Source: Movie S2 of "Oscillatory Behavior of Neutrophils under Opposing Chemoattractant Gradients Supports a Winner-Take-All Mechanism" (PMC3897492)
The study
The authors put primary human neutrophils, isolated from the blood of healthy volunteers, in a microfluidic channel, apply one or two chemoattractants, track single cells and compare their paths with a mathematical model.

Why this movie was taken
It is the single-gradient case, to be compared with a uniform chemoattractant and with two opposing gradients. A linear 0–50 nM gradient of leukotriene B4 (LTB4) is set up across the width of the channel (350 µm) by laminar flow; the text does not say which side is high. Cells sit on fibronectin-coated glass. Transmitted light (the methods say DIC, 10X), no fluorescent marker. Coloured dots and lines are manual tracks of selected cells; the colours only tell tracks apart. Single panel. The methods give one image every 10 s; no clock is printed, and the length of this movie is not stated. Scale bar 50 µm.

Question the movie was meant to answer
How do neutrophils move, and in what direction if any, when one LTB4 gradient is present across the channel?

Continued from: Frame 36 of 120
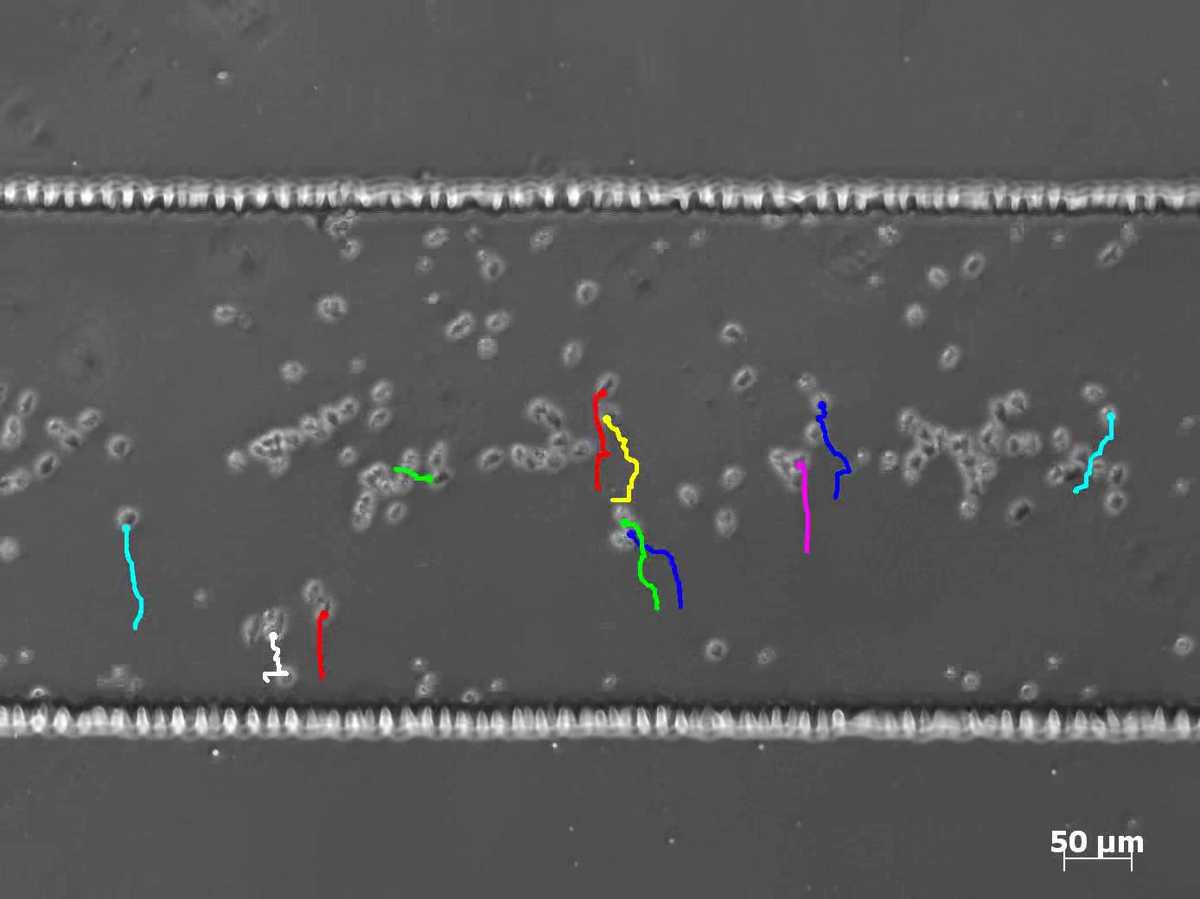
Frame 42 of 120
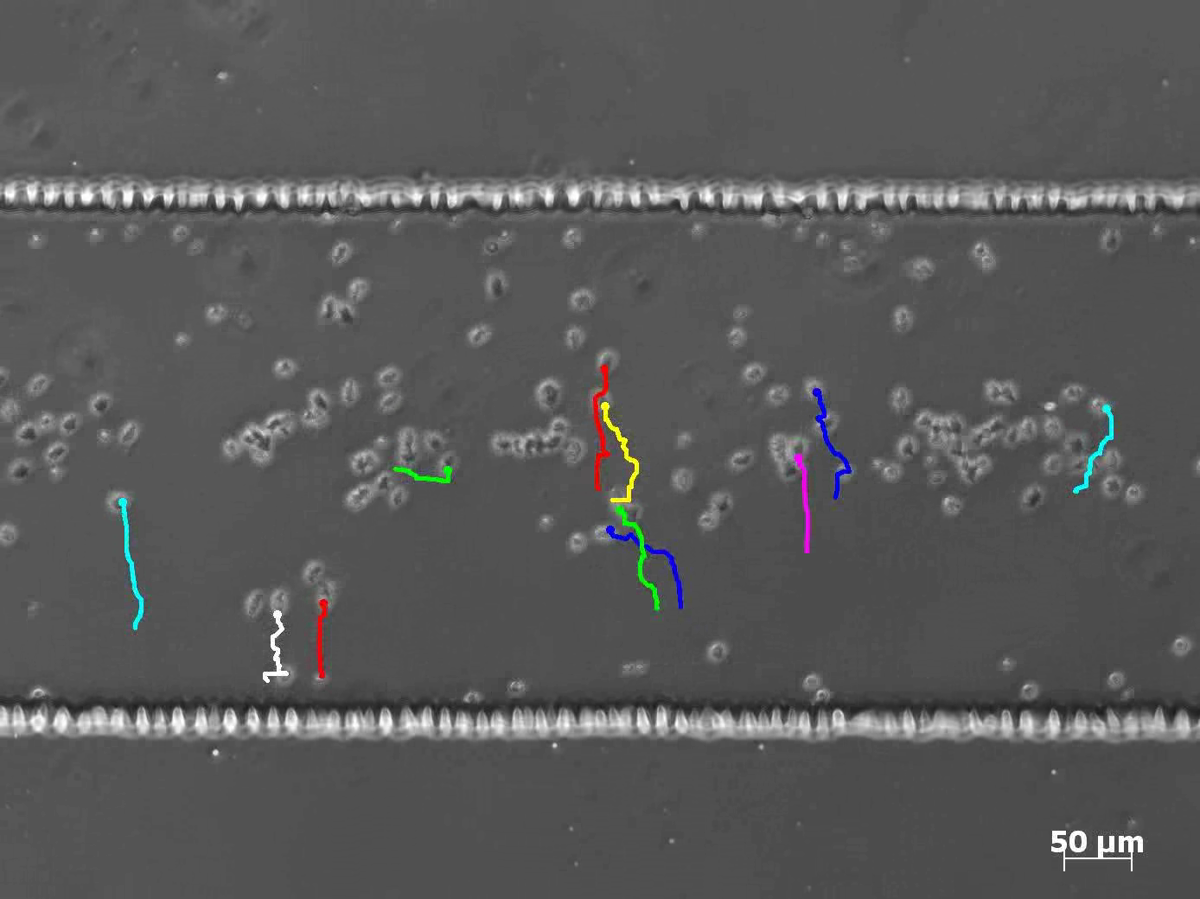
The neutrophils keep their heading while their pace diverges again, so "settled into a more even climb" was premature. In a nominal minute, left cyan gains about 19 µm, leading red 18 and white 16, but magenta and right cyan only about 3–6 and near-wall red about 7. Fast and slow cells lie at both low and mid-channel positions, so local LTB4 alone does not set speed; each cell's protrusion–retraction cycle and its neighbours probably matter too.

Cell–cell adhesions give way as chemotaxis continues. A cell at the hook's tip gradually separates and climbs about 15 µm, leaving a straight row, while one string thins into separate cells. Mid-channel green slides along its clump, pauses, then makes its first small climb.

Lower blue sidesteps about 15 µm toward a round cell that has just settled beside it. Its body crawls across gradually although its marker jumps, so this fits active crawling and not a sudden tug. It draws away from green, weakening the idea of stable coupling.

The response now divides by position: about two-thirds of the untracked cells between mid-channel and 70% of the width climb, typically by 10 µm, but only two of nine higher up do and four slip back. One cell of a pair vanishes within a frame there, consistent with weak attachment.

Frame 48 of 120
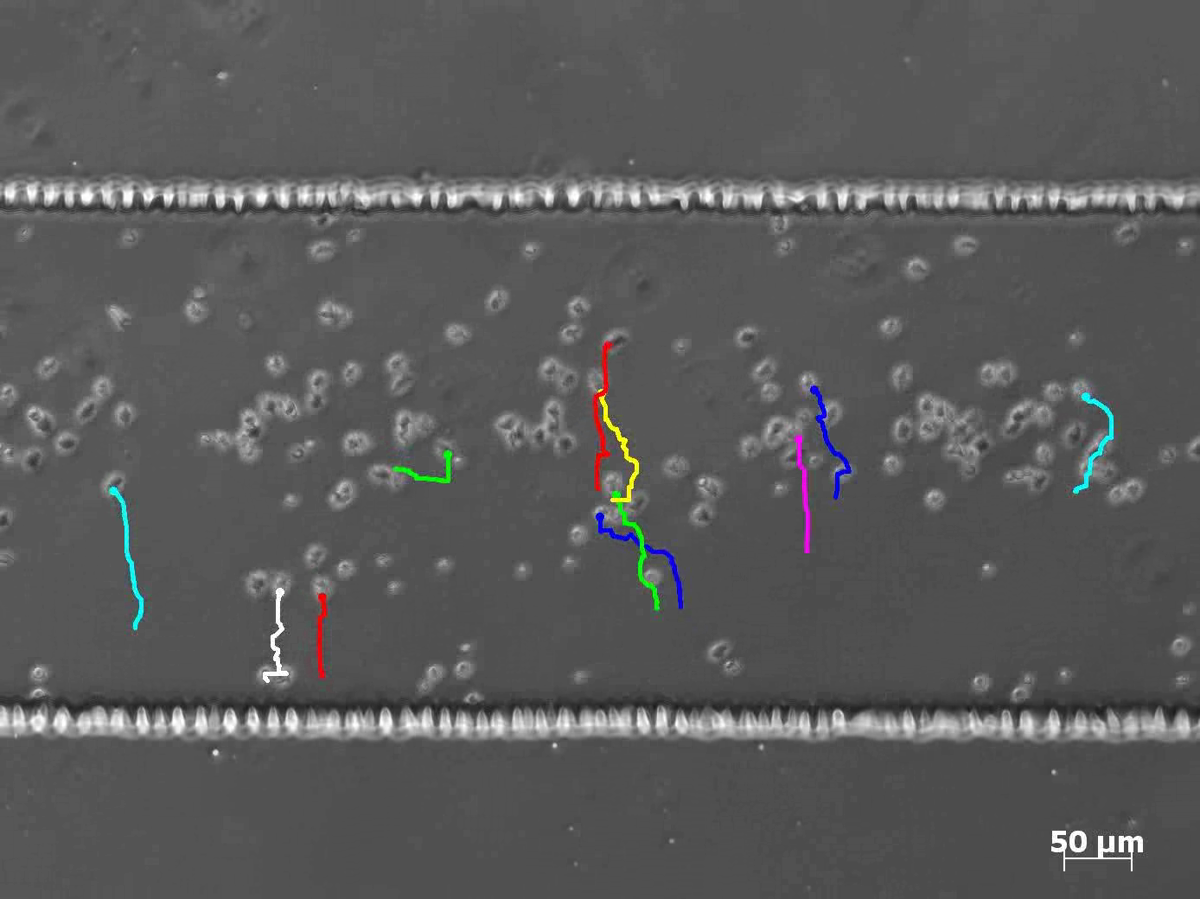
The neutrophils' shared heading now extends to cells that adhesion had held back. Mid-channel green, which had mostly slid along its clump, climbs steadily by about 12 µm in a nominal minute, so it could sense LTB4 but was probably restrained by contacts. The straight row beside the red and yellow tracks breaks into a loose group nearer the opposite wall. At least two untracked cells beyond left cyan climb about 12 µm, so the bias is not just a product of which cells were tracked.

Speeds still vary: white and leading red gain about 18 µm and magenta 15, while right blue almost stalls. Left cyan advances about 9 µm, then pauses for the last 30 s, supporting intermittent protrusion.

Right cyan (about 15 µm), lower blue and left cyan all shift the same way along the channel, with no clear opposite shift. I may have discounted drag too strongly; it could add to fluctuating fronts. Small round cells near the lower wall turn over frame by frame, still carried by flow.

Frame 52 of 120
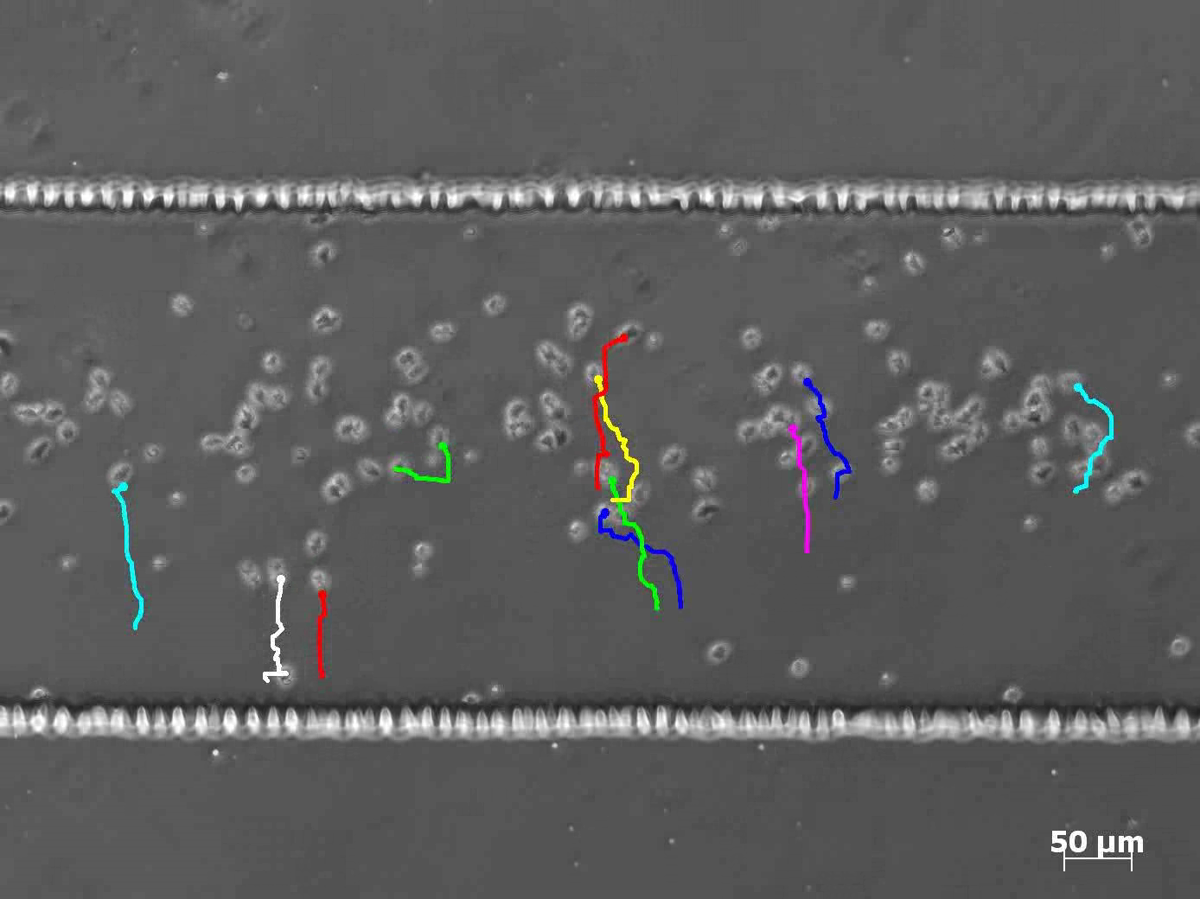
The neutrophils keep climbing, but the front-runner now wanders. In a nominal 40 s lower green, yellow and white gain about 10–11 µm across the channel and magenta 9, while near-wall red and lower blue barely advance. Two untracked cells, one beside white and one just ahead of near-wall red, climb about 8–10 µm too, so the bias is shared at low positions.

Leading red, about three-quarters of the way across, moves about 13 µm along the channel and only 5 µm up. If the far wall is rich, it is near 37 nM, where the relative difference across a cell is only about 4%; weaker bias is possible, but one turn could equally be a stray protrusion.

Left cyan also turns the way red does, whereas right cyan and right blue veer the opposite way as they climb. My renewed case for drag is therefore weakened, and fluctuating fronts fit better. Small round cells visit white's neighbour and leave within frames, so such contacts remain weak.

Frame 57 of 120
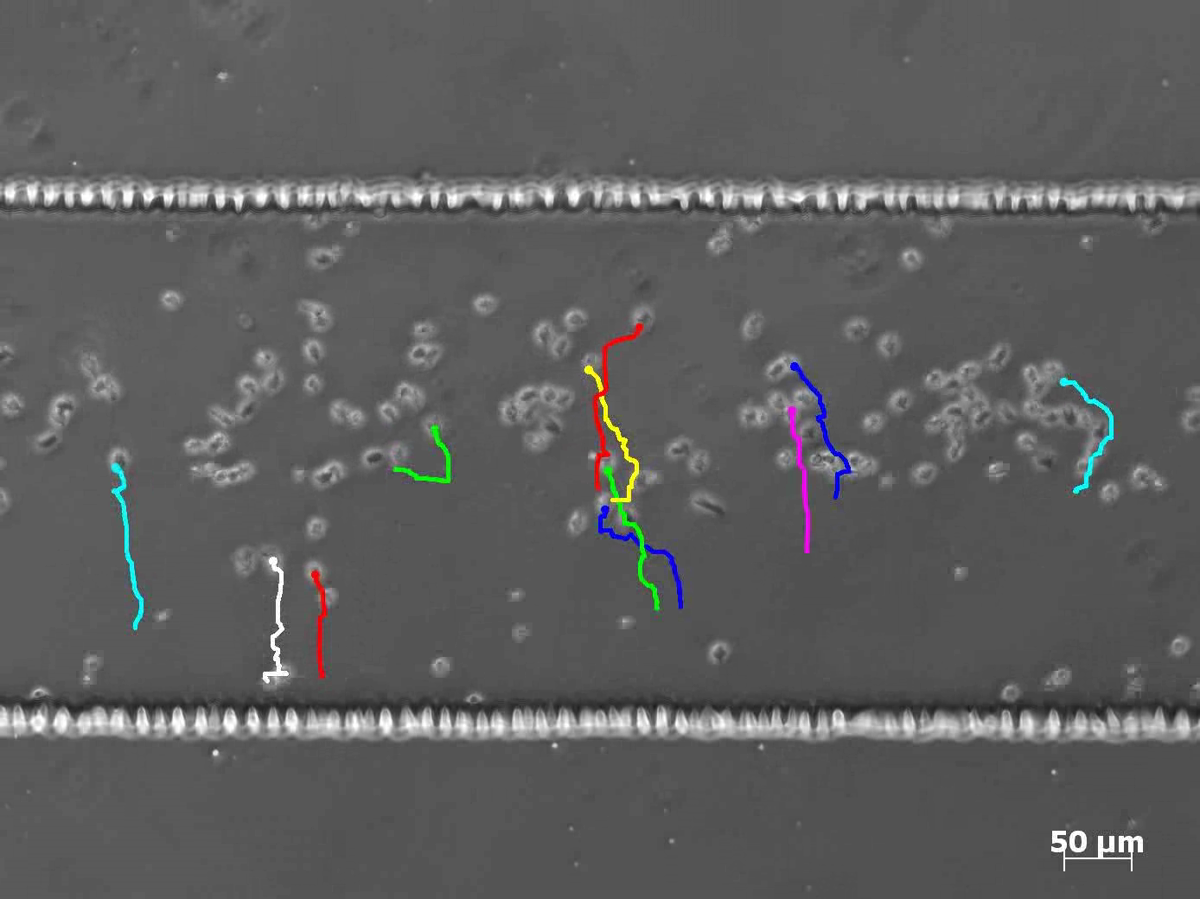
The neutrophils show their directional bias again as ten of eleven tracked cells climb, each along its own axis. In a nominal 50 s left cyan gains about 15 µm, near-wall red and white 13, and mid-channel green, magenta and right blue 12. Near-wall red's stall was therefore a pause, consistent with intermittent protrusion; lower blue stays nearly still beside green.

Leading red remains oblique (about 10 µm along the channel, 8 up), so its turn was more than a momentary stray protrusion. Yellow, right blue and right cyan veer the opposite way, which again argues against drag steering them all. Right cyan climbs only 3–4 µm, though at a lower position than red, so a shallow relative gradient cannot be the only cause of sideways travel.

Round cells arrive abruptly behind right blue, beside its earlier path, and stay for the last few frames, suggesting flow capture by anchored cells. One untracked cell nearby draws out into a spindle without climbing: elongation alone does not mean productive migration.

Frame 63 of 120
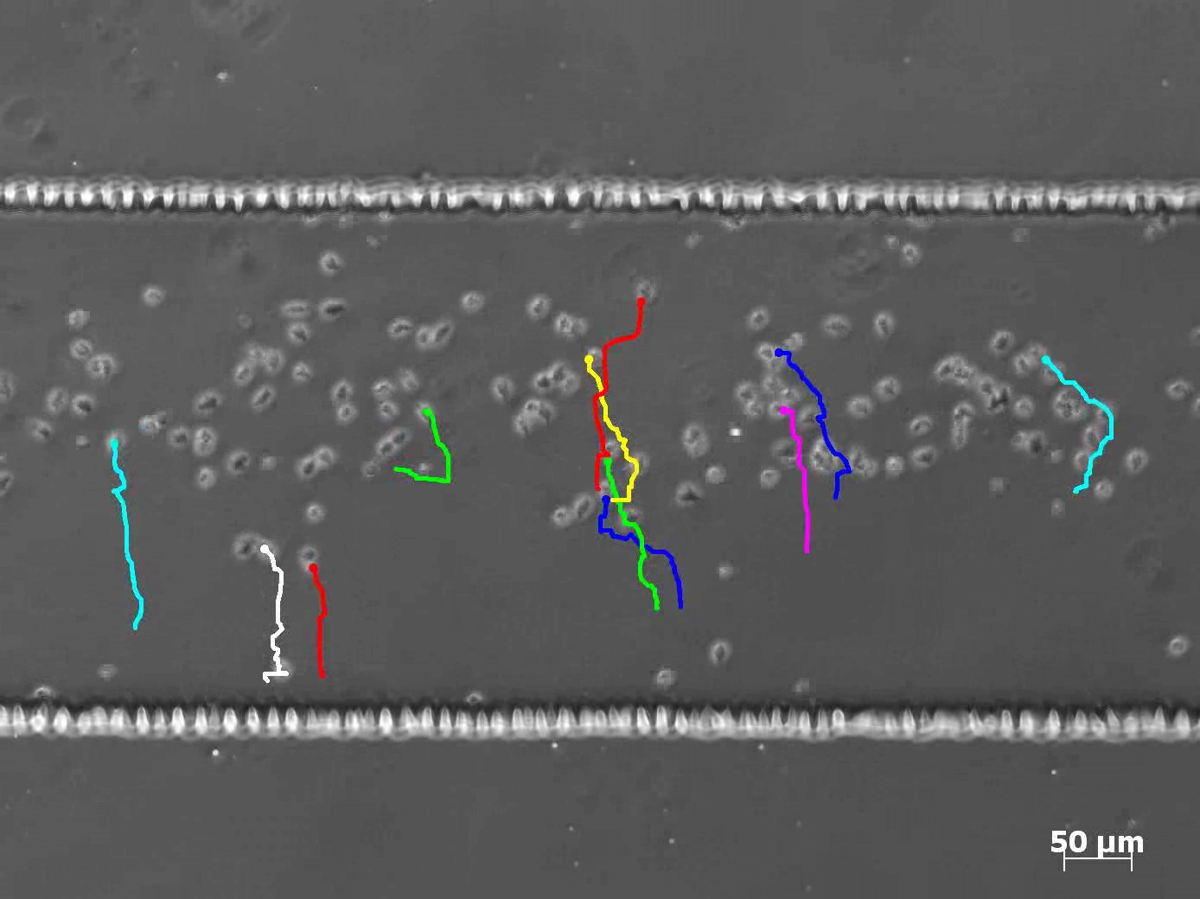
The lead neutrophil has regained its chemotactic heading: after its sideways run, leading red climbs about 18 µm in a nominal minute with almost no lateral movement. It is now about four-fifths of the way across, near 40 nM LTB4 if the far wall is rich, so its turn was not a lasting loss of gradient sensing at high background. Left cyan and right cyan climb about 17 µm each and mid-channel green 12, but near-wall red gains only 5 and magenta slides sideways.

Every clear sidestep (white, mid-channel green, magenta, right blue, right cyan) goes the same way along the channel, as do some untracked cells. I dismissed drag too firmly: flow, or a slightly tilted gradient, may add a weak lateral bias.

Rows between left cyan and mid-channel green split into single cells, so cell–cell adhesions continue to yield, probably to crawling forces. The untracked spindle appears to shorten as it moves obliquely, suggesting that its rear finally released.

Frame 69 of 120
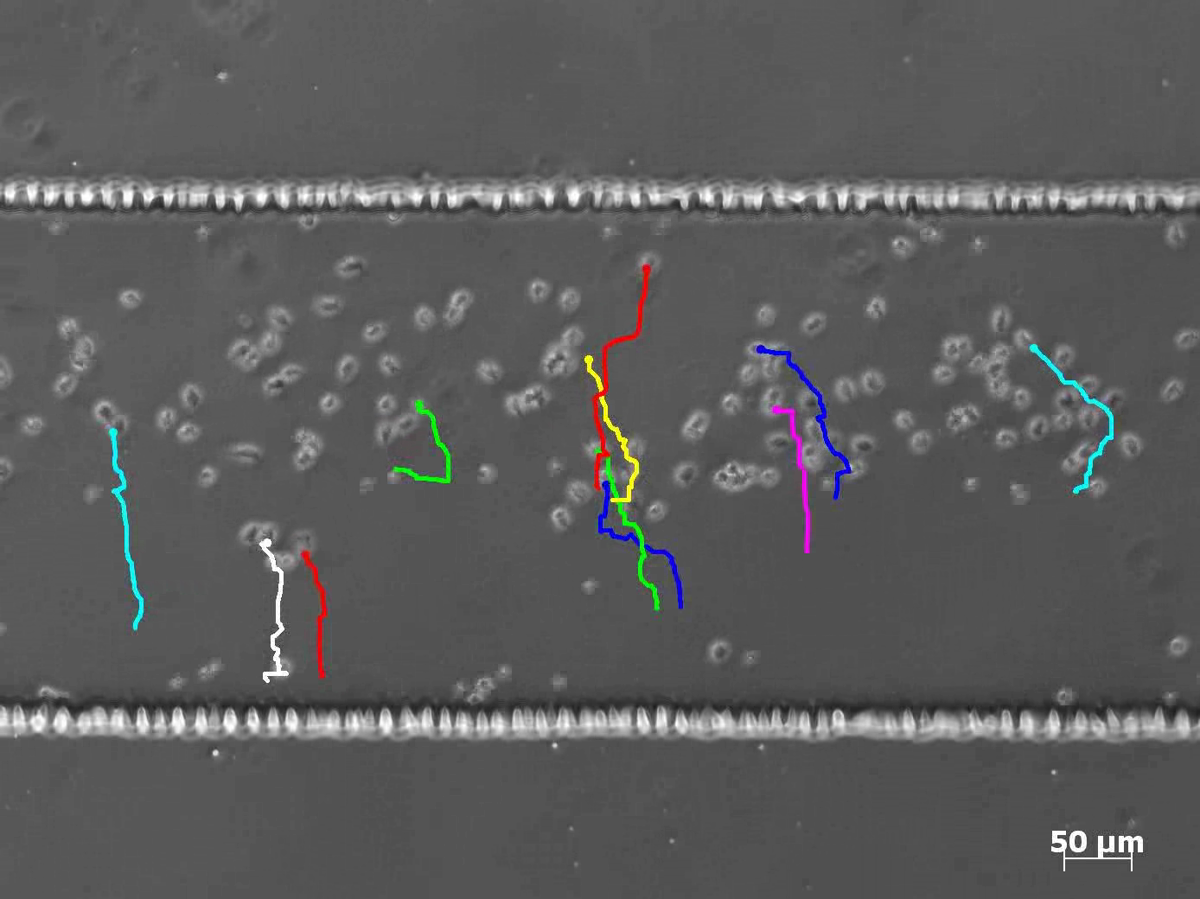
The lead neutrophil still reads the gradient high up: leading red climbs about 24 µm in a nominal minute with little sideways drift, one of its fastest runs. It is now almost nine-tenths of the way across, near 44 nM LTB4 if the far wall is rich, where a 10 µm cell would sense only about a 3% difference. My suggestion that the bias weakens with position therefore gets no support from this cell. Most untracked cells between 70 and 80% of the width climb too, although those above them hardly move.

Others are slower. Lower blue and near-wall red climb about 11 µm, left cyan 8 and lower green, veering sideways, about 7. White, with round cells beside it, barely moves. Yellow's marker stays put with no clear cell left beside it, so its track has probably ended.

Right blue goes mostly along the channel (about 14 µm), and magenta, mid-channel green, near-wall red and right cyan shift the same way. This repeats the previous lateral bias, so weak drag or a tilted gradient remains likely.

An aggregate between yellow and magenta appears abruptly and then stays, which fits capture from flow rather than crawling together.

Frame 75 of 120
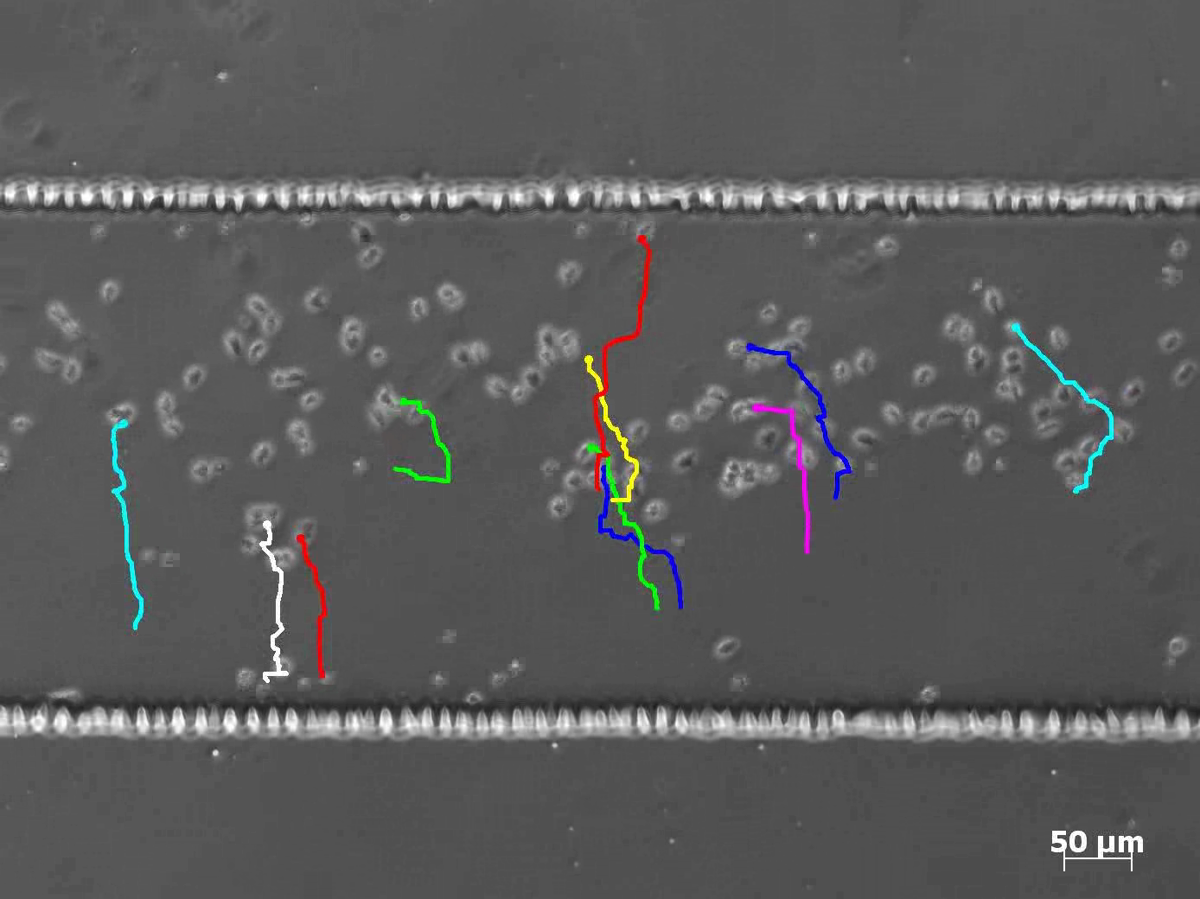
The leading neutrophil has almost run out of gradient and still climbs. Leading red gains about 21 µm in a nominal minute, turning slightly sideways only at the end, and is now about 94% of the way across, near 47 nM LTB4 if the far wall is rich. In this cell, high background has not abolished the BLT1-driven bias. White moves about 14 µm ahead despite its attached neighbours, so those contacts did not hold it for long. Near-wall red and lower blue gain about 11–12 µm.

Mid-channel green and magenta move almost purely along the channel (10–14 µm), right cyan combines sideways and upward travel, lower green edges a few micrometres sideways and right blue adds a sidestep. All share one direction for a third interval, which fits weak drag or a tilted gradient; left cyan's opposite sidestep shows that fluctuating fronts also contribute.

Yellow's marker stays fixed while nearby cells rearrange, which supports its track having ended. The near-wall third now holds few large cells besides white, red and their neighbours, consistent with upward migration, though wash-off could contribute.

